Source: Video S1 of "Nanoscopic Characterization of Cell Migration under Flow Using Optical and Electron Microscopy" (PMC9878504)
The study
The authors culture a cell monolayer inside a microfluidic channel as a stand-in for endothelium, perfuse KG1a cells (a human acute myelogenous leukemia line used as a model of blood stem/progenitor cells) over it, and study cell behaviour under flow by light and electron microscopy.

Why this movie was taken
It is the basic condition of the flow assay, without an added inhibitor. The monolayer is CHO-E, Chinese hamster ovary cells transfected to express human E-selectin, grown on a fibronectin-coated channel. In the assay, KG1a cells are perfused in, left for 60 s to settle, and buffer flow is then resumed. Single-panel time-lapse bright-field imaging, 20x objective, with no fluorescent marker; the blue tint reports nothing specific. Shear stresses in the study were 0.25 to 4 dyne cm–2; the value for this movie and the frame interval are not stated. Scale bar 100 µm.

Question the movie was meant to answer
How do KG1a cells behave over an E-selectin-expressing monolayer in the flow assay?

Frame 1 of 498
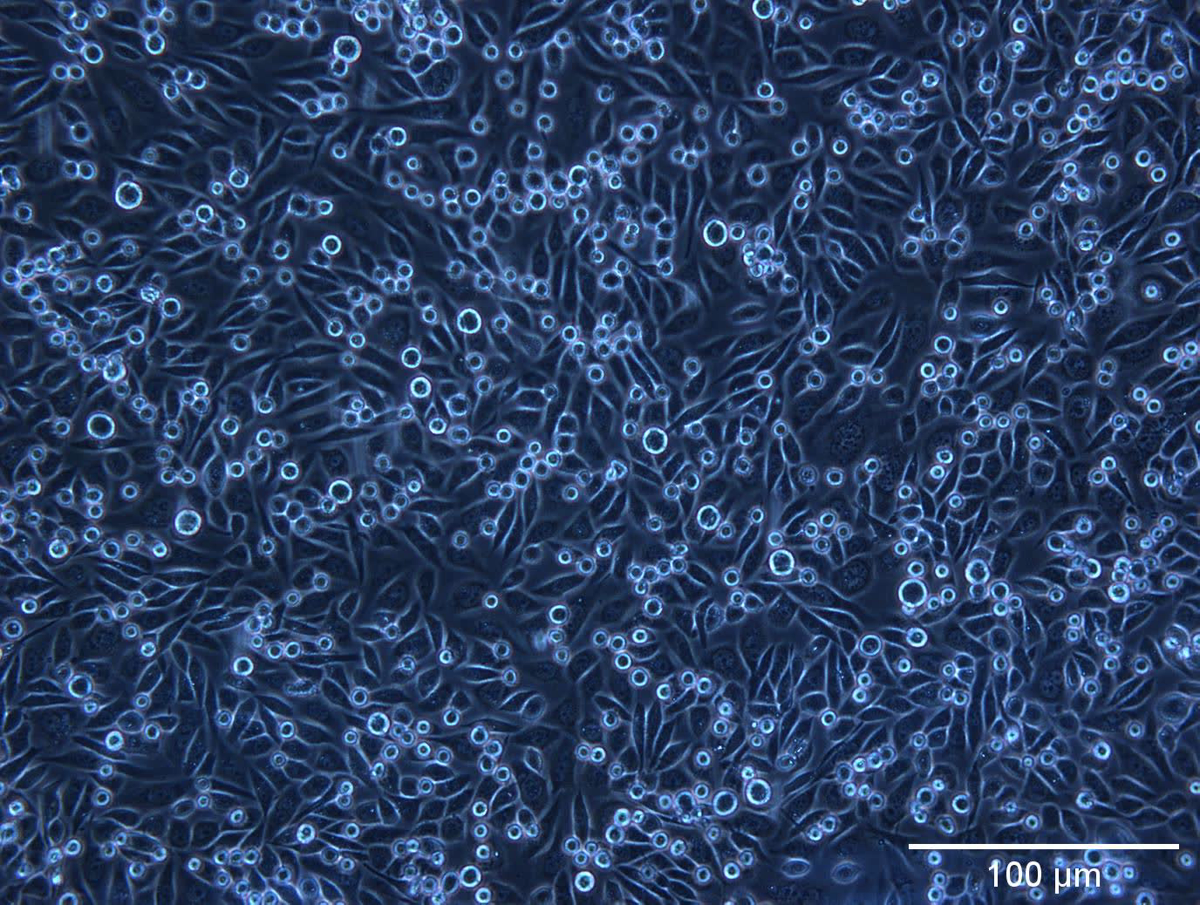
This system isolates the first step of blood-cell homing: capture from flow by E-selectin. The CHO-E cells stand in for inflamed or bone-marrow endothelium, holding human E-selectin up into the channel. From other work, KG1a cells carry sialyl Lewis x-type glycans on PSGL-1, CD44 and other glycoproteins. E-selectin binds these glycans quickly and releases them quickly, so under shear a cell can roll: bonds form at its leading side while loaded bonds break at its trailing side, sometimes with membrane tethers slowing it. The experiment asks whether these short-lived bonds can hold KG1a cells against the drag of flow while still letting them advance.

The CHO-E cells now form a nearly continuous sheet of spread, spindle-shaped and polygonal cells, so ligand should be available almost everywhere. Many round, refractile cells lie over it, singly and in short chains or clusters. Most are probably settled KG1a cells, still rounded rather than spread; some, perhaps including the larger ones, could be dividing or loosening CHO cells, which lack of a marker leaves unresolved. Most are in sharp focus near the monolayer, but a few faint smears may be cells moving during the exposure, so flow may already be on. Contact is visible; adhesion and rolling cannot be judged from one frame.

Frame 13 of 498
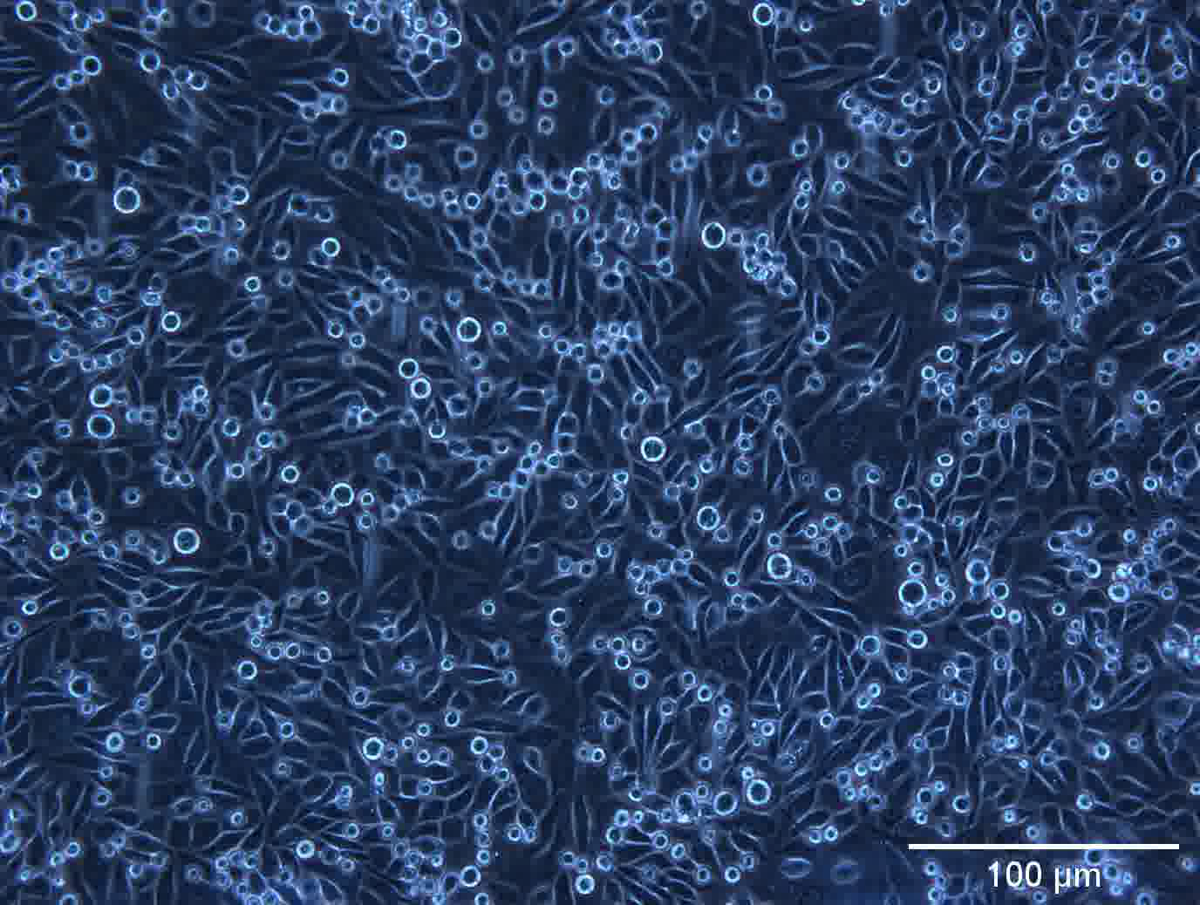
E-selectin is now visibly holding some cells against flow while letting them creep. Faint streaks, lying along one axis and changing place from frame to frame, are probably unbound cells carried past during the exposure. Several larger round cells advance along that axis only a few micrometres to about one cell diameter, far slower than the streaks, as expected for rolling.

Their motion is uneven: one starts quickly, veers slightly sideways and nearly stops beside a stationary large cell, while another stays put and then advances. Nearby cells feel similar flow, so bond number probably differs locally: new bonds slow a cell, and loss of loaded trailing bonds lets it pivot forward. Contact with neighbours could also slow them.

The moving large cells are therefore more likely KG1a than the dividing or loosening CHO cells I suggested. Most smaller round cells stay put; they may be firmly held KG1a or rounded CHO-E, so immobility alone does not show selectin adhesion.

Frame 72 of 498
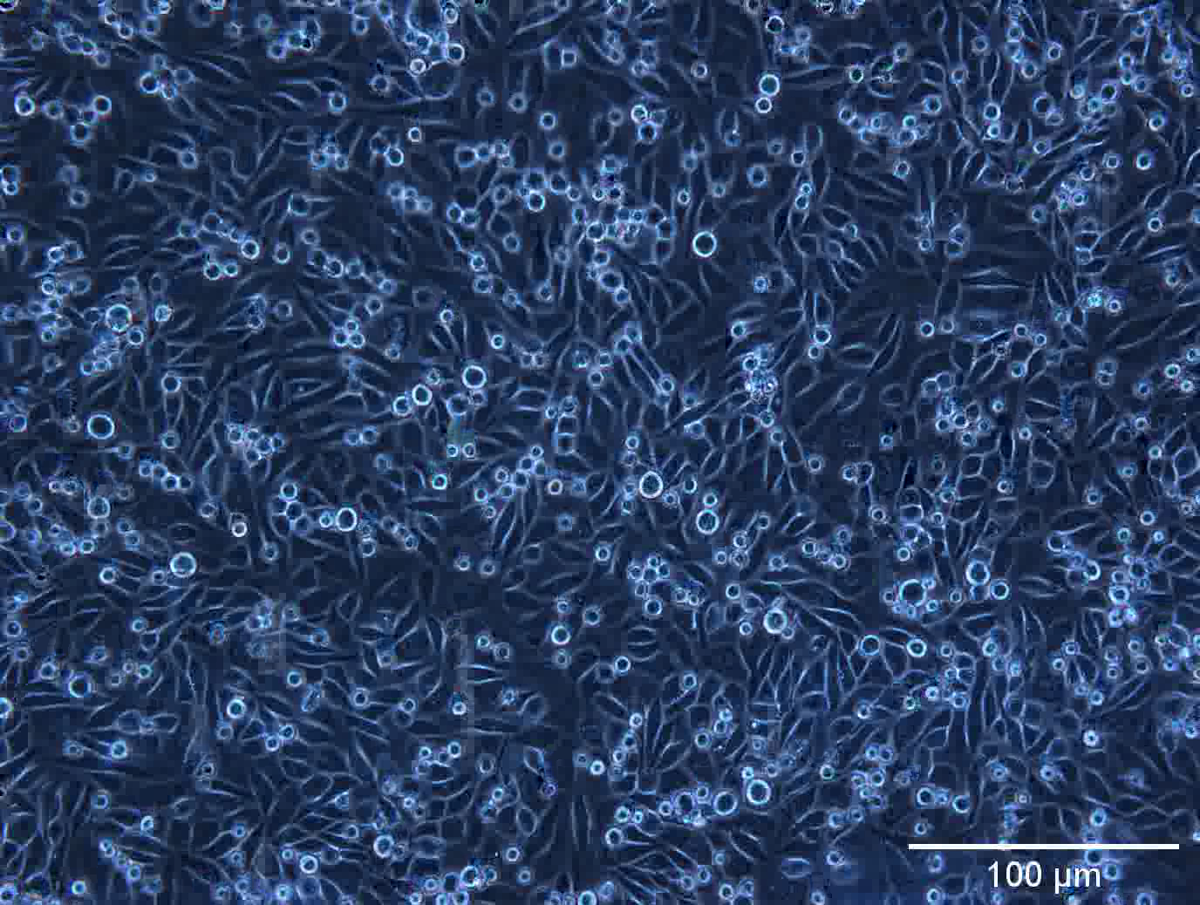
E-selectin is now slowing most captured cells to a crawl without locking them in place. Between these frames, several large cells advance roughly 10 to 20 µm along the flow axis, while faint streaks show unbound cells still racing past. The spread CHO-E cells keep their pattern, so the round cells are moving over a fixed layer.

Many smaller round cells have also shifted and regrouped, with old chains breaking up and new ones forming. This corrects my earlier view that most stay put: over a longer interval most of them creep, typically about 7 µm, making them more likely KG1a than rounded CHO-E.

Hold can also fail and return for a whole group. A clump of about eight small cells beside the isolated large cell in the upper centre holds, slides about 24 µm within about six frames, leaves a member behind, then creeps again. Shared contacts probably failed together before new ones formed downstream.

One large cell, apparently the same one, travels about 40 µm, then creeps only a few micrometres beside a cluster of smaller cells; local E-selectin density, obstruction or shielding could explain that. A few large cells do not move at all; these may be firmly bound KG1a or rounded CHO-E.

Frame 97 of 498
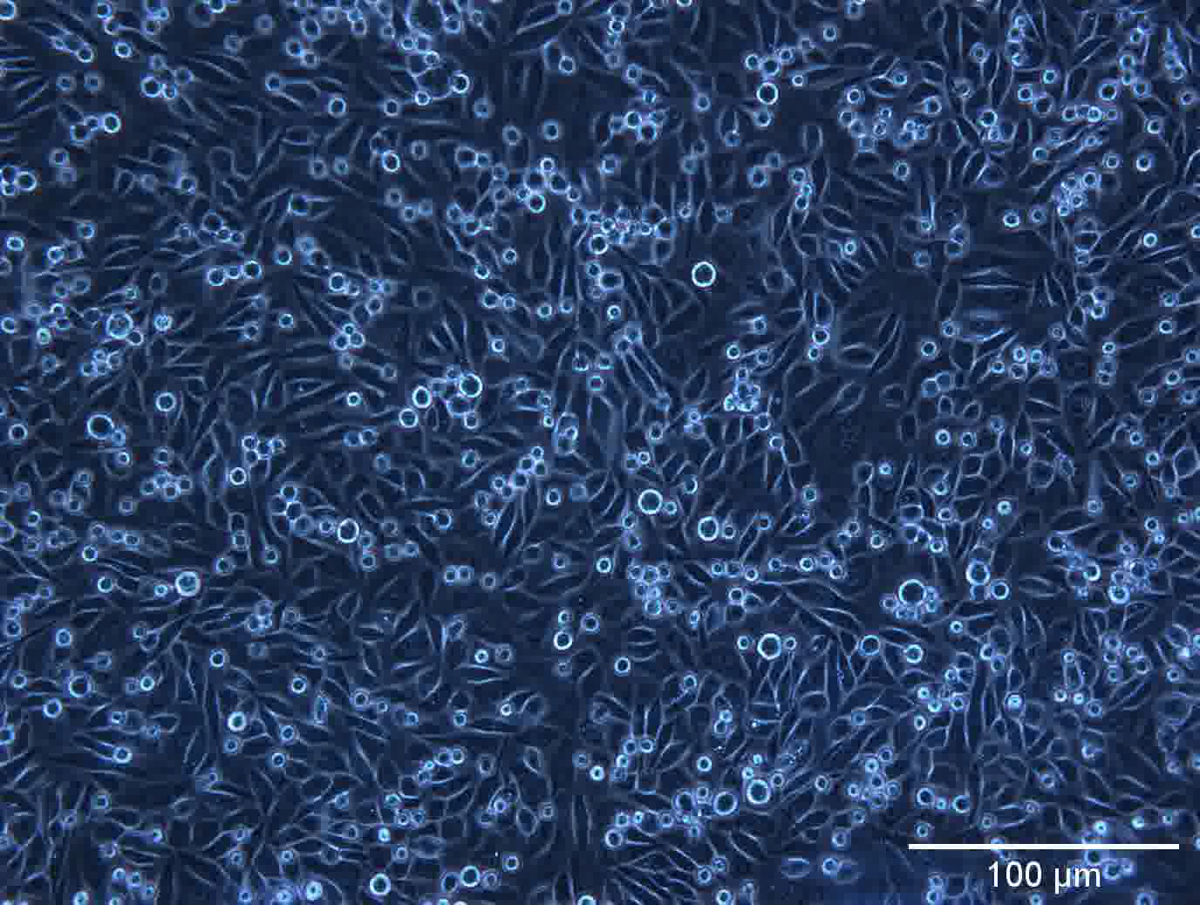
E-selectin is probably still supporting slow, uneven rolling: captured cells keep advancing without any visible release into the stream. Several large round cells move about 4 to 11 µm in the same flow direction, while the CHO-E sheet beneath them holds its pattern. They stay round, so nothing here shows a switch to spreading or firm arrest.

Speed varies in time as well as between cells. The isolated large cell in the upper centre and another near mid-field both cover most of their distance in the first half of the interval, then slow. With few cells touching the isolated one, crowding is a less likely cause; a local gain in bonds, or slower release of trailing bonds, could explain its slowing. A faint streak, probably an unbound cell, passes beside it without carrying it along.

Other large cells barely move despite similar surroundings, so firmly held KG1a and rounded CHO-E both remain possible. Smaller cells continue to regroup, but their crowding prevents confident tracking. Without an inhibitor, E-selectin dependence remains inferred.

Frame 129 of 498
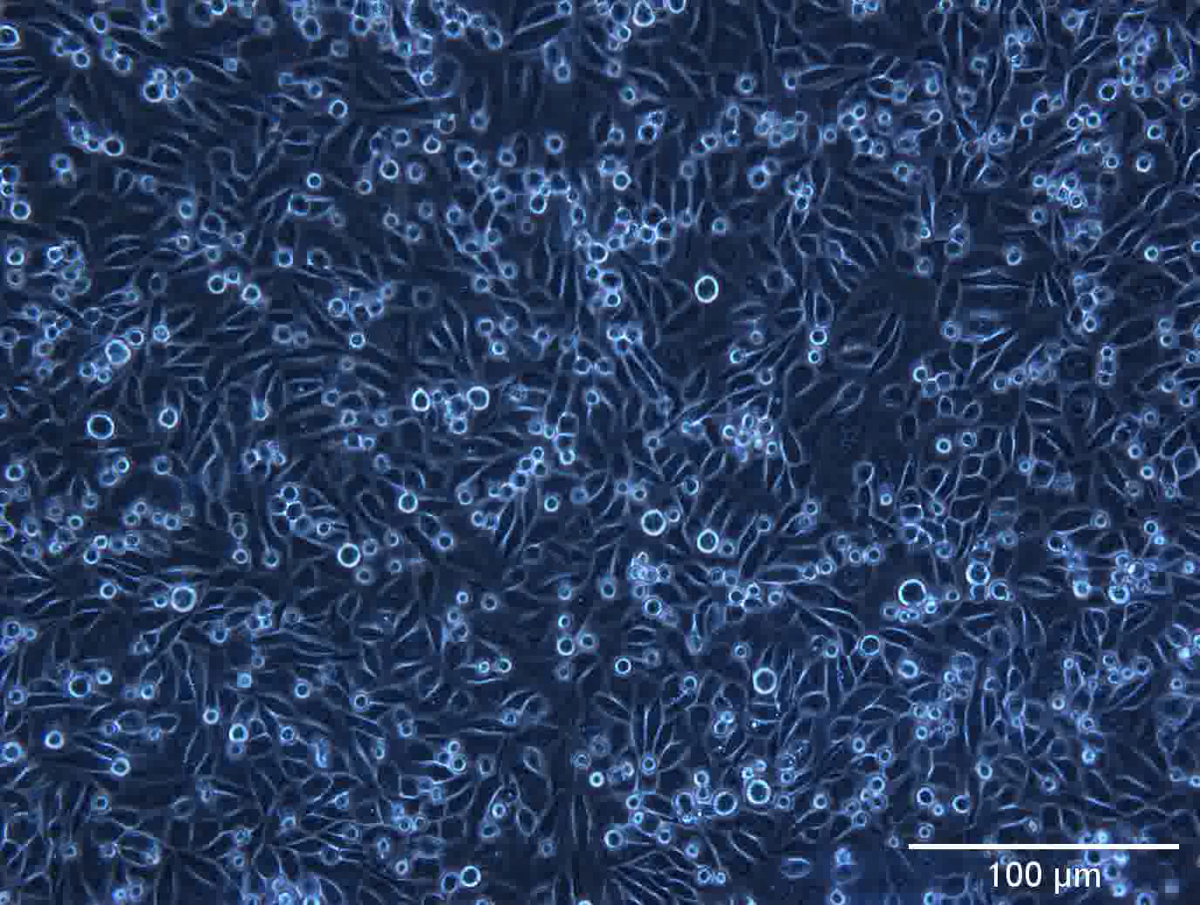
At least one captured cell now appears to let go and be caught again, suggesting that E-selectin bonds can fail together and then re-form downstream. A bright, medium-sized cell beside the left-central pair of large cells creeps about 4 µm, then disappears from its place. Within a few frames, what is apparently the same cell is about 24 µm downstream, where it crawls again. This adds a single-cell release to my last note, which saw none. The cell could have lifted off briefly or stayed on a stretching tether or a few weak bonds; the frames cannot tell these apart.

Other large cells advance about 5 to 13 µm in the same direction, so slow, uneven rolling continues. The isolated large cell, still without close neighbours, slows gradually rather than abruptly, covering about 3.7 µm in the first half and 1.8 µm in the second; a gradual gain in bonds would fit.

Several equally large cells do not move at all. Their persistent immobility suggests a separate population, either firmly held KG1a or rounded CHO-E; none visibly spreads.

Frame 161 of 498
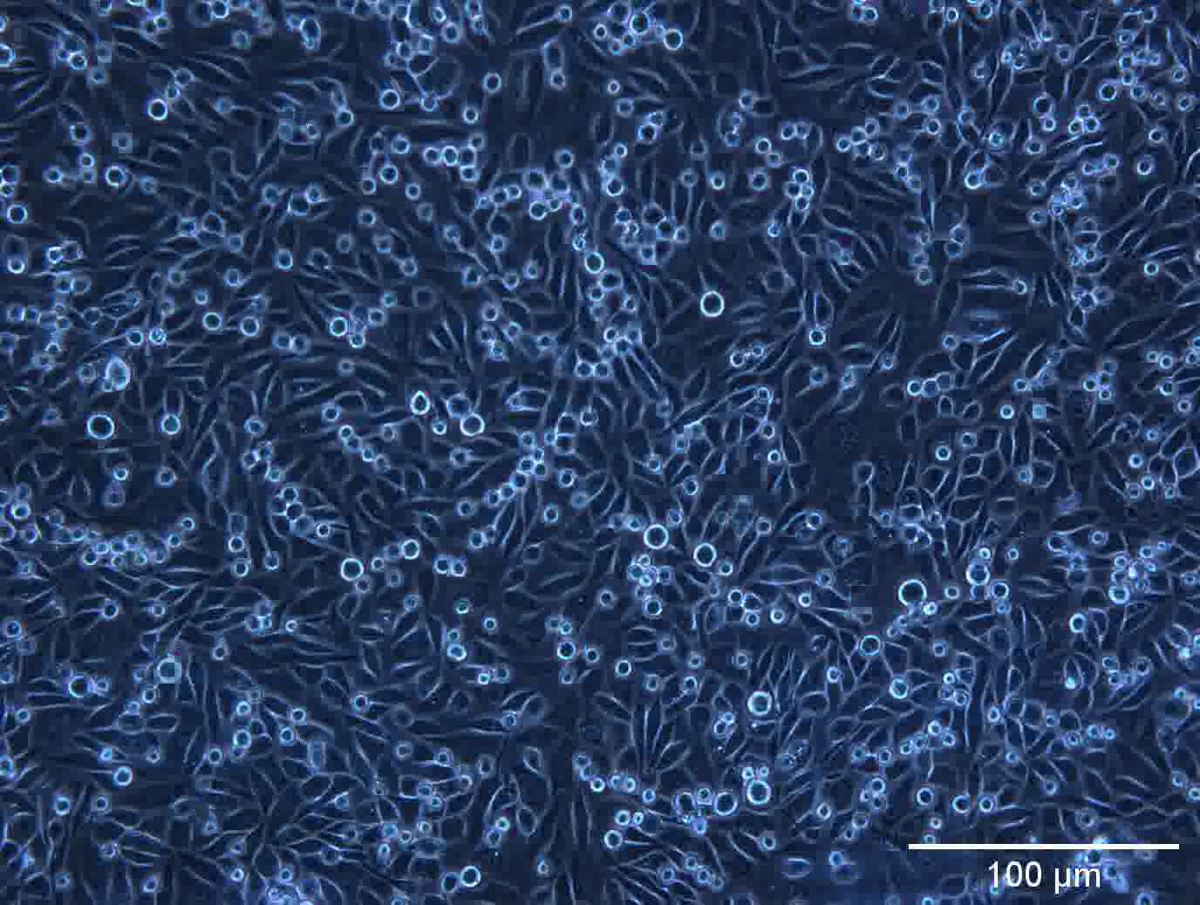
E-selectin now appears to catch a slipping aggregate, not only single cells. A compact cluster of small round cells, right of mid-field, the clump that slid earlier, creeps downstream as a unit by about 14 µm. It then leaves its place between two frames, exposing the spread CHO-E cells beneath. In the same frame a faint outline of similar size appears about 17 µm farther along the flow axis. The cluster was therefore probably slipped and re-held rather than swept off, although compression leaves the new outline indistinct. Cells stuck to one another and piled above the layer add drag while sharing few contacts with E-selectin, so losing those few bonds could free them all at once; this is inferred.

Single cells mostly hold. Several large ones advance 5 to 10 µm, another apparently about 27 µm fairly steadily, while the same immobile large cells stay put. Elsewhere, small cells regroup into curved rows across the flow, including a dense one near the left edge. Slower cells blocking followers, or flow disturbed around neighbours, could align them; neither requires stronger selectin binding.

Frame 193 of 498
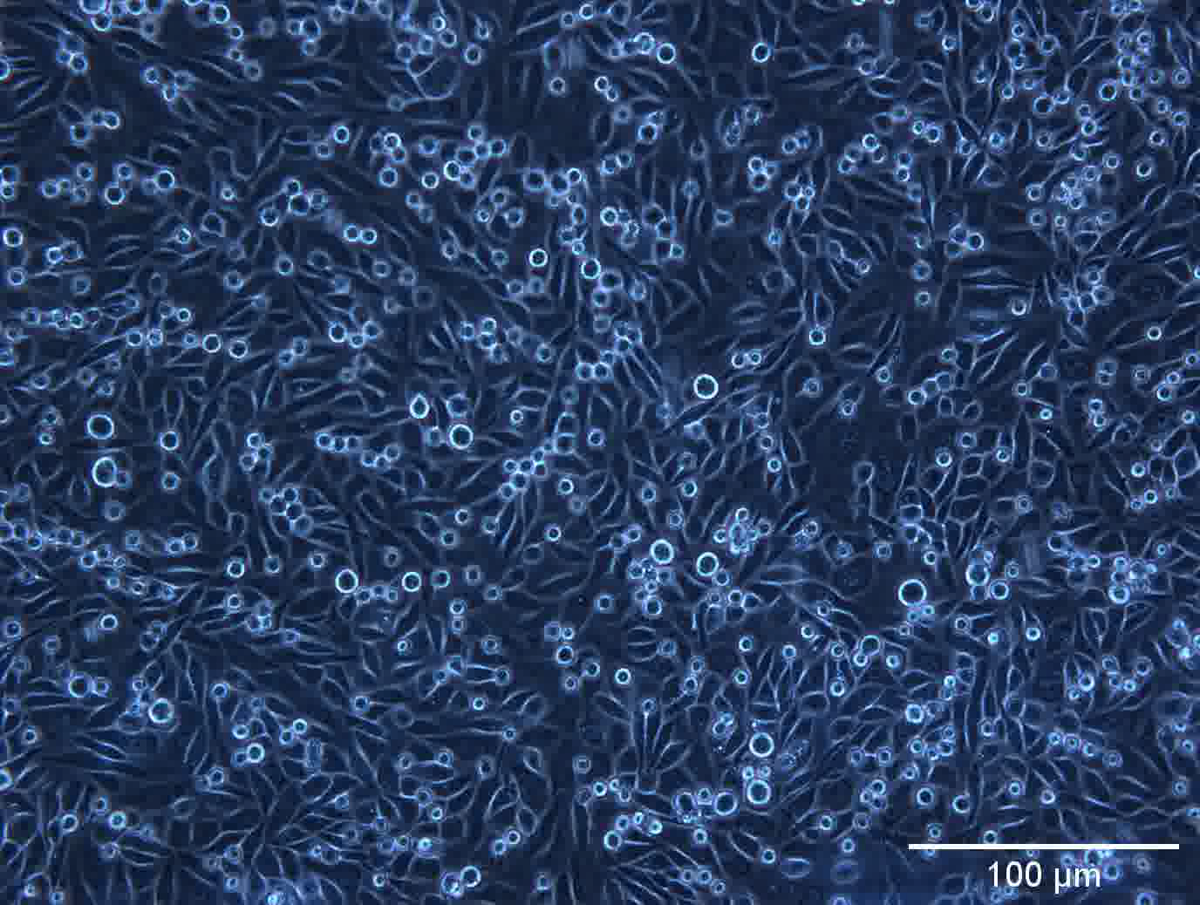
E-selectin capture is probably still working in bursts: slow rolling, a brief slip, then renewed holding. The isolated large cell near the upper centre creeps about 12 µm, then advances roughly another 18 µm within about four frames and slows again. It has no close neighbours and nothing visibly blocks it, so crowding explains neither the slip nor the stop. More likely, several loaded bonds failed before enough new ones formed downstream; a stretching tether is another possibility.

A large cell just upstream of an immobile one on the left does the same. If it is the same cell, it passes its neighbour and lands about 28 µm farther on within four frames, then creeps another 8 µm and nearly stops. Most other mobile large cells advance about 4 to 15 µm, and none visibly spreads.

The aggregate right of mid-field comes back into focus where its faint outline appeared, with its members still together, and advances only about 5 µm. This supports slip and recapture over loss. Aggregates can therefore be retained as single cells are, probably depending on how many members touch the CHO-E layer.

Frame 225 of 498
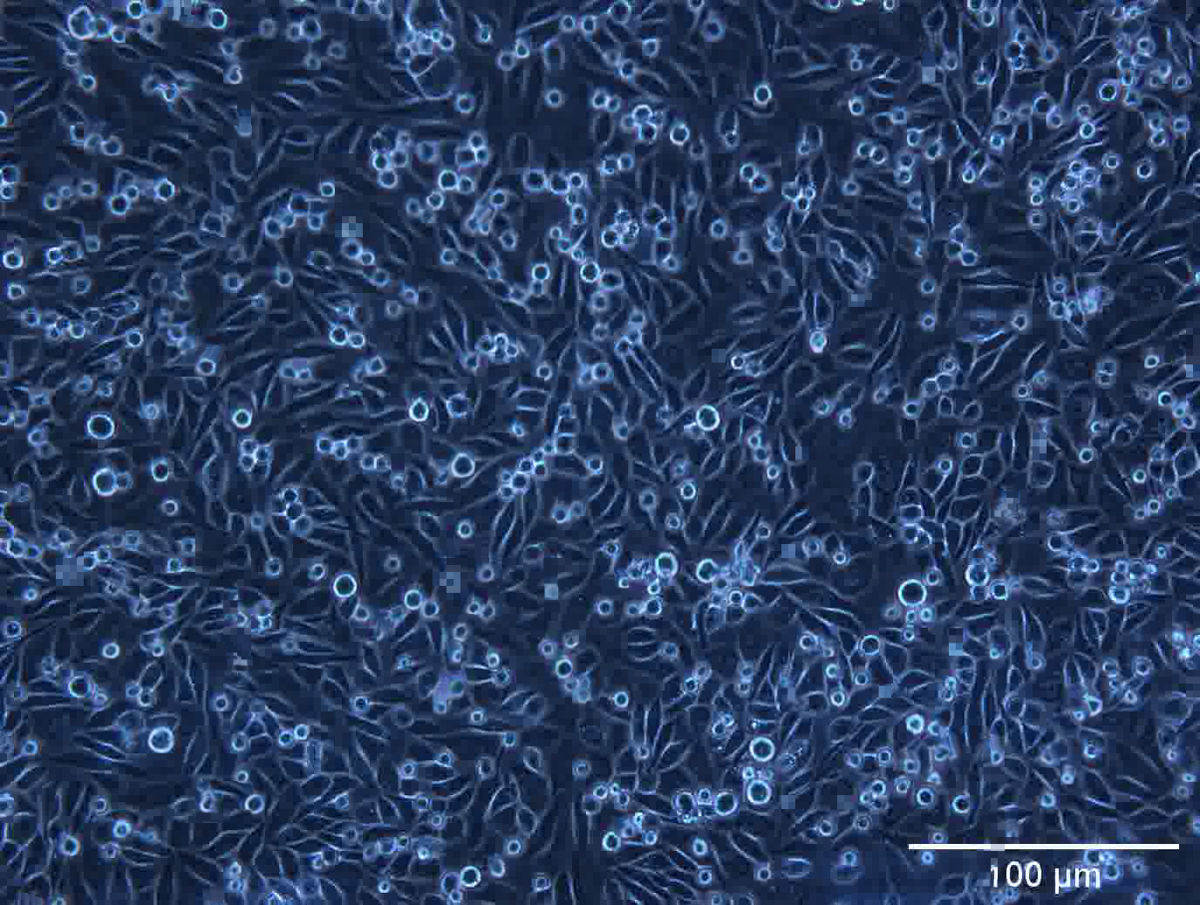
E-selectin is probably still setting an uneven, slow advance, with little net release among the cells that can be followed. The isolated large cell right of mid-field moves about 11 µm over the first three-quarters of the interval, then barely advances. The larger cell of the left-central pair moves about 10 µm while its neighbour stays put. Other large cells move only a few micrometres. Because compression freezes some patches, I would not read the brief pauses as bond events.

The compact aggregate right of mid-field travels about 12 µm and comes alongside the large cell it sat upstream of. Its pace is uneven, quickest in a short blurred slide before mid-interval, and its members change places as it goes. It stays together without being swept away, so some members probably keep or renew contact with the CHO-E layer, though neighbouring cells could also brake it.

The same immobile large cells remain round and fixed. Their persistence supports a distinct state or cell type, but does not separate firmly held KG1a from rounded CHO-E.

